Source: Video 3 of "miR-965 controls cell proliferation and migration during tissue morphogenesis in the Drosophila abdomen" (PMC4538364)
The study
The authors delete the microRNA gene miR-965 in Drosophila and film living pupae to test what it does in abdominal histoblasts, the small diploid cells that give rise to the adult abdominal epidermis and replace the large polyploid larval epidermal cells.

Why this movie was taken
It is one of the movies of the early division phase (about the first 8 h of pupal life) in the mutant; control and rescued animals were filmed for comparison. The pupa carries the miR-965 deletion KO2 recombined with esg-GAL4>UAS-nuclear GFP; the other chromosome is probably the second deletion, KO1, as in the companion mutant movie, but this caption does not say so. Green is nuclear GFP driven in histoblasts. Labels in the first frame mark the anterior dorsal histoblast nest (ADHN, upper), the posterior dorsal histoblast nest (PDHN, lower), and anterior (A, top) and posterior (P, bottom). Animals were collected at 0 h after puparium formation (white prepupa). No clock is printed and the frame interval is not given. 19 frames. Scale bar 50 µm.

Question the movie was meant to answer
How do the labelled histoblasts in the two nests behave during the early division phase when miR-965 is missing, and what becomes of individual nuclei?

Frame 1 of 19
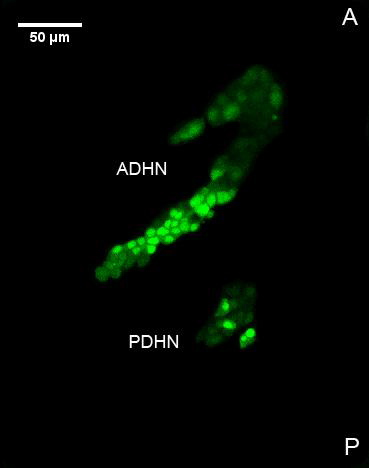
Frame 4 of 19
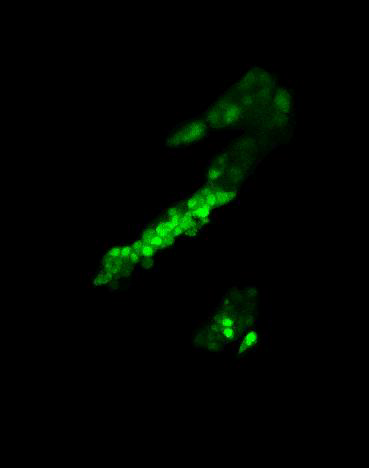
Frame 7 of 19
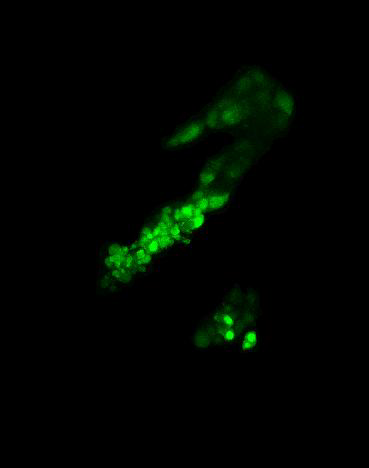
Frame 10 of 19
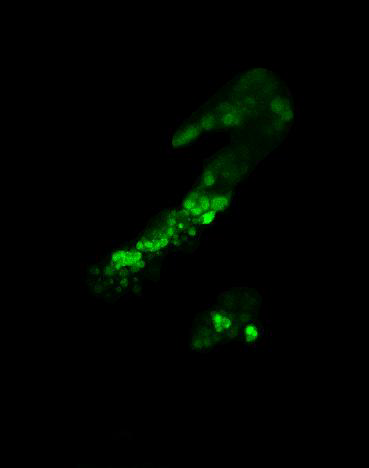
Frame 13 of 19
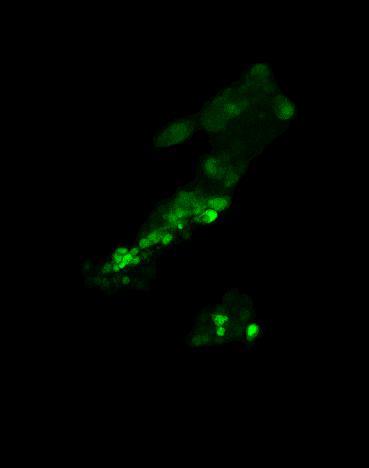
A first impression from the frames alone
Tip histoblasts seem to fall apart directly out of a mitosis-like state. Seen: distinct nuclei at the tip give way to large, evenly filled, merged bodies (frames 5-6), then to many smaller bodies (7-8), then to dim, scattered, unequal and partly hollow bodies (9-10). The tip does not refill afterwards. Known: nuclear GFP spreads into the cytoplasm at envelope breakdown and is reimported by daughters. Inference: the cells die during or just after mitotic exit, as in mitotic catastrophe or micronucleation after premature division, and not from interphase. That would link a cell-cycle fault to death. The upper-end group passes through a similar filled state around frames 12-15 with much less breakup, so the outcome may depend on position or on division number. Filming damage and pre-mitotic apoptosis that mimics GFP release remain possible.

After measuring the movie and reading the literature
Some dying fly cells fill before they shatter
In one microRNA-mutant fly, the label that normally marks nuclei spread through some cells before they broke into pieces, but only 2 of 5 deaths I could follow singly (one in this movie, one in another genotype) showed this order, and the films cannot tell a failed division from ordinary cell suicide.

What cannot be tested comes first: no chromosomes, caspase activity or frame times are recorded in this movie, so whether these cells die in mitosis cannot be decided here.

When histoblasts divide, the nuclear envelope opens, nuclear GFP floods the cell, and the daughters gather it back. In control, rescue and another mutant, viewed frame by frame, such waves end in ordered daughters. One lineage in Video 2 stays filled for two frames, splits once and regains nuclei two frames later.

At the tip of this nest a blurred phase is followed by something less orderly. Nuclear-scale contrast dips at frame 6, then bodies rise from 5-6 to 12-15, some tiny or ring-like, and the outer tip fades faster than the upper arm. Three facts weaken this. The outermost tip is already blurred at frame 1; a two- to three-fold rise is what division would give; and the size spread overlaps that of the first frames.

Single cells give the order more clearly, in small numbers. Of five deaths followed, two passed through a filled stage: a crowded mid-nest cell here, from sharp nucleus to broad body to pieces, and an isolated cell in Video 8, where string is overexpressed, which swelled, became lobed and lost two thirds of its signal in about 90 minutes. Three, all in this movie, broke from a compact bright state with no filling resolved. The filled route is thus one of at least two appearances.

Why they fill is open. Filling is the mitotic look in healthy cells, comes as a wave, and string drives mitotic entry; this favours failed mitosis, about 0.35. But dying cells leak nuclear proteins too, the Video 8 cell broke into several lobes with no two-cell step, and Video 2, also mutant, divides without breakup; leakage without mitosis is about 0.4. Overlaid normal divisions or damage to one animal take the rest.

The source paper already reports these nuclei fragmenting, calls it apoptosis and reproduces it with string. Its figures of the division phase show no breakup sequence. What is left as new is the filled stage before breakup in two cells, one per genotype. Premature mitosis as a cause of death is known in general, and in tracheoblasts precocious mitosis was harmless. A histone marker with a caspase sensor at 1-2 min intervals, in several mutants and light-matched controls, would decide.

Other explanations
1. Apoptosis without mitosis: nuclear GFP leaks, then the cell blebs. For: envelope leakage is known in apoptosis (review); multi-lobed breakup; compact deaths in the same movie. Against: group timing and the mitotic look of filling in healthy cells. About 0.4.
2. Ordinary divisions overlaid with deaths that began elsewhere. For: only a 2-3-fold rise in bodies, tip already blurred at frame 1, bodies remain at the tip to frame 19. Against: ring-like and tiny bodies, and fading beyond the upper arm. About 0.15 as the main account; likely as a contributor.
3. Light or mounting damage to this one animal. For: unclocked movie, unknown dose, late distortion, absent from the other mutant. Against: control and rescue filmed for 9-10 h divide in order, though equal dose is not known. About 0.1.
4. Focus change or saturation: unsaturated tip and sharp neighbours argue against; overlap in projection cannot be excluded. Under 0.05.

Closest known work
PMC4538364 (source; passages opened) is nearest: same movie, nuclear fragmentation already reported as apoptosis and reproduced by string. Left as new: only that GFP fills some cells before breakup, in 2 of 5 deaths followed.
PMC2672598 (opened, passages): string starts the fast histoblast divisions and its overexpression causes premature proliferation; no death out of mitosis in the passages read.
PMC5953539 (opened, passages): precocious mitosis of tracheoblasts after Chk1/ATR loss gave no extra damage or death; other tissue and perturbation, a counterexample.
PMC8656038 (opened, passages): review; premature mitosis as a cause of mitotic catastrophe is known.
PMC7184752 (opened, passages): review; nuclear envelope leaks in apoptosis, the main rival.
PMC7542455 (search abstract only): Cdc25A or Cyclin E1 overexpression gives mitotic aberrancies in human cells.

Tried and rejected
Movie-wide count of tiny bodies: fraction 0.11 in Video 3 against 0.02-0.04 elsewhere, but only 0.03 in Video 8, where breakup is plain by eye; it failed its positive control, so its low values are not evidence of absence. It also rose to 11 per frame late in Video 2, where nuclei are crowded. A first blob detector gave noisier tip counts with little net size change by frame 9 (8.5 px at frames 1 and 9), which went against a simple shrinkage trend. Whole-nest contrast could not resolve single mitoses. A fixed window on the Video 8 cell included neighbours and showed signal rising again at frames 48-49; replaced by a moving box. A first all-frames sheet came out blank through a crop error and was redone. 'Position decides' was not supported: at the upper end one cell fills without breakup at frames 13-14, but two cells later detach and one fades.

